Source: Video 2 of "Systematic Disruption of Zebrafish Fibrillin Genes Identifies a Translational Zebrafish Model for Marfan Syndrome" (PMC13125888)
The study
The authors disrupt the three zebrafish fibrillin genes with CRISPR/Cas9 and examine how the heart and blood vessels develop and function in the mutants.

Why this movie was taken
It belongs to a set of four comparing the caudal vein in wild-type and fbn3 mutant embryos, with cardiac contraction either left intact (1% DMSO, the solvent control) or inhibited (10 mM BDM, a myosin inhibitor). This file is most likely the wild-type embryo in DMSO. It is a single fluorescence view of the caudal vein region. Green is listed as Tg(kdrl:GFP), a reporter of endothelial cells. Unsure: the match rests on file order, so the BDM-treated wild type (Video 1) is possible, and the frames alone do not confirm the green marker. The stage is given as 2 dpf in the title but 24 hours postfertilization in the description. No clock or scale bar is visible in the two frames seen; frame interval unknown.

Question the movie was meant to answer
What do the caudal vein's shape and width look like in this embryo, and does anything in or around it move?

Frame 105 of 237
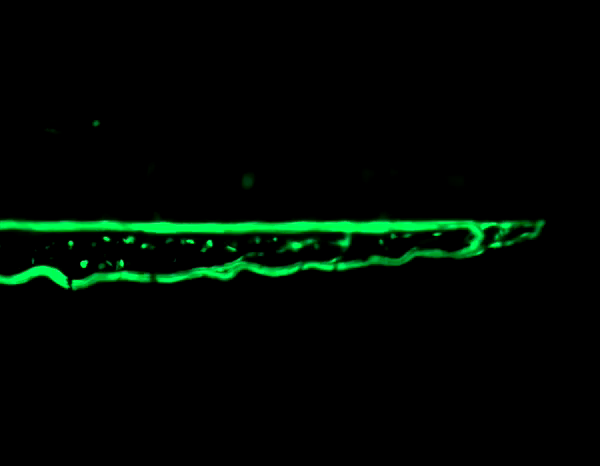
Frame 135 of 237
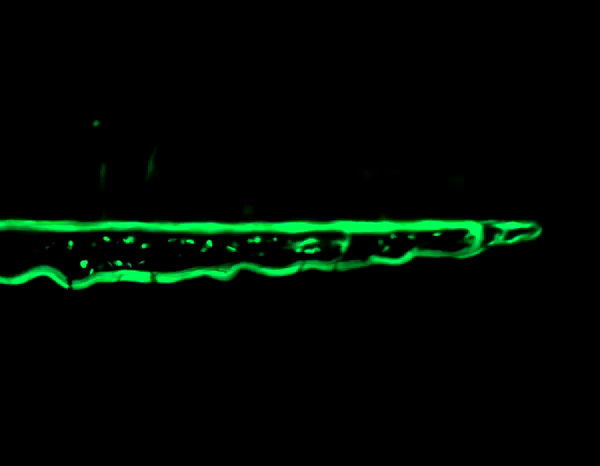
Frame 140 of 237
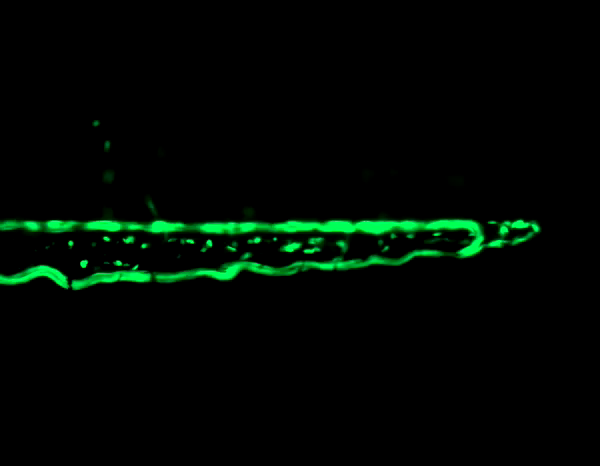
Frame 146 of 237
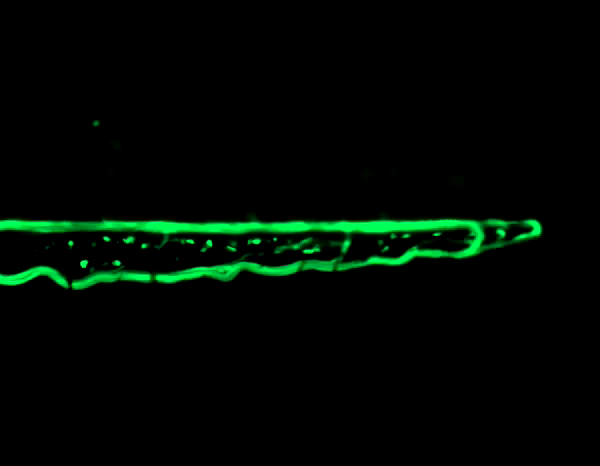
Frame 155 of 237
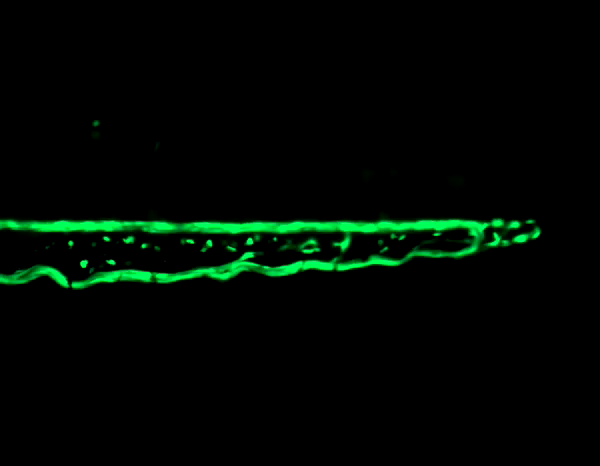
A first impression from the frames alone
Two cells arriving from one venous segment pile up, and the third creeps tailward and parks. Seen: a cell appears under the artery at about frame 105 and drifts headward. A second appears at the same entry by about frame 134 and follows. They close up into one bright triangular body at 154-155, which becomes oblong by 161 and then stays put to the end. A third cell at the entry by about 154 dwells until about 179, then creeps smoothly tailward, opposite to venous return, and halts by about 214-218 beside a small fixed spot. Inference: the first two cells may have plugged a narrow headward outlet, so pressure sent the next cell the other way. If so, lodged cells can reverse flow in a plexus segment within a few heartbeats. Alternatives are active crawling by a labelled non-erythroid cell, or a closed side pocket. The notes record the arrivals but not this sequence or the reversal.

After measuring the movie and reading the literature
Blood cells jam; a later cell heads tailward
Once in one zebrafish tail, two blood cells arriving from a small vein bunched up and almost stopped in the network under the main artery, and the next cell paused at the same entry and then moved toward the tail, but nothing shows that the jam caused this or that flow reversed.

Blood descending a venous intersegmental vessel divides when it reaches the caudal plexus. In one embryo, this film catches several fluorescent circulating cells at such an entry. Only 80 of 237 frames are distinct, spanning about 18 heartbeats.

The tests that would decide the proposed cause could not be run or did not support it. There is no plasma tracer, wall marker or depth. No cell had travelled through the tailward segment before the jam, so its prior direction is unknown. The lodged pair and the tailward cell did not move in step beyond chance. The pulse test failed on its own positive controls. Cause and reversal are therefore untested.

What is seen is secure. Cells descend one vessel and emerge at one spot under the artery. The first clear cell drifts headward; the second presses against it by frame 132; the two form one body whose brightness is compatible with two cells. A third cell waits at the entry for about two beats, moves about 12 pixels tailward over roughly two and a half beats, and stops until the end. This happened once: two cells headward, one tailward.

Three details qualify the original account. The body creeps two more pixels headward, while landmarks are nearly still. Another cell had already crossed the headward lane at the start. A fainter cell ahead of the pair paused and then left headward, and the pair advanced as it did so. The third cell also spent longer at the end of the feeding vessel than its predecessors, a hint of obstruction, but it arrived at a different phase of the heartbeat.

The modest explanation is passive traffic at a fork, with the third cell's choice possibly chance, another depth or a blind pocket. Crawling is unlikely: at the paper's heart rate the cell ran about 10 pixels per second, though the time scale is inferred. Parking beneath a second venous entry in the same fish occurs without a flip. Of five other movies opened, two show blood flow and neither repeats the sequence.

The source text, legends and Figures 3, 4 and 6 do not report it; Supplementary Figure 6 could not be displayed. Obstruction by single red cells in zebrafish microvessels is known, as are reversals around blocked capillaries and two-way flow in immature zebrafish brain vessels. What remains new is one example in another vascular bed, without a demonstrated cause.

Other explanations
These are not exclusive of one another.

1. The jam diverted C and changed or reversed flow in the tailward segment. About 12%. For: order of events; a very faint spot at (268,241) vanished by u55, before C arrived. Against: no prior direction, no coupling, E still leaving headward, and the spot is near the compression floor. Another faint spot also changed as cells passed it.

2. C's branch choice was unrelated to the jam: chance at a fork, another depth, or a blind pocket. About 50%, largely contained in the passive-traffic account. For: C parks for the rest of the film; a cell also parks beneath a second venous entry (x~380) with no preceding jam. Against: C rests in contact, in projection, with the body before leaving.

3. Active crawling of a labelled non-erythroid cell. Under 5%. For: smooth motion. Against: inferred speed and arrival in the bloodstream. In mmc12, whose image count fits the paper's 30 s neutrophil series, cells wander a pixel or so per image; scales differ.

4. Artefact for the main tracks. Under 3%. Duplicated frames were removed and landmarks are stable.

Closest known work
Nearest: PMC5747476 (opened, selected passages): in zebrafish trunk microvessels each red cell almost blocks the vessel, flow slows and fewer cells enter. Same: cells obstructing fine fish vessels and affecting followers. Differs: intersegmental arteries at 4 dpf. Left as new: only one native example in the caudal plexus of a two-cell pile-up followed by a cell going the other way, with cause untested.

PMC8421069 (opened, keyword passages): simulated single-capillary occlusion in mouse cortex causes flow reversals in neighbours, depending on topology; it cites in vivo reversals downstream of occlusion. Same: the proposed mechanism. Differs: imposed blockage, brain.

PMC3419171 (opened, keyword passages): bidirectional flow in 14 of 20 zebrafish midbrain segments before pruning. Differs: no single-cell trigger reported in those passages.

PMC10721208 (opened by keyword): mentions that occlusive effects redistribute network flow.

PMC5054008 (opened by keyword): models red cells in the caudal vein plexus; my terms found only a reference-list hit.

PMC13351919, PMC11480766 (abstract openings only): red cells lingering at bifurcations.

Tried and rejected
Against the reading:
- Body drift versus C steps: r=0.24, 5 of 24 shifts equal or higher. My earlier argument that they moved apart together is withdrawn.
- C's slowing in the feeding vessel is confounded by pulse phase, n=1 against 2.
- Pulse test on C: p=0.09; its positive controls failed (p=0.08, 0.42), so it is uninformative.
- Second venous entry (x~380): a cell emerges about u19-22 and parks, no tailward follower. Stall near x~310: holds about u41-60, then releases headward, no flip.
- Other movies: mmc4 and mmc11 show no match. In mmc11 a cell below the artery dwells for tens of images, without a flip. mmc1, mmc3 and mmc12 cannot test it.
- Pulse periods computed for mmc4 and mmc11 were not credible and were not used.

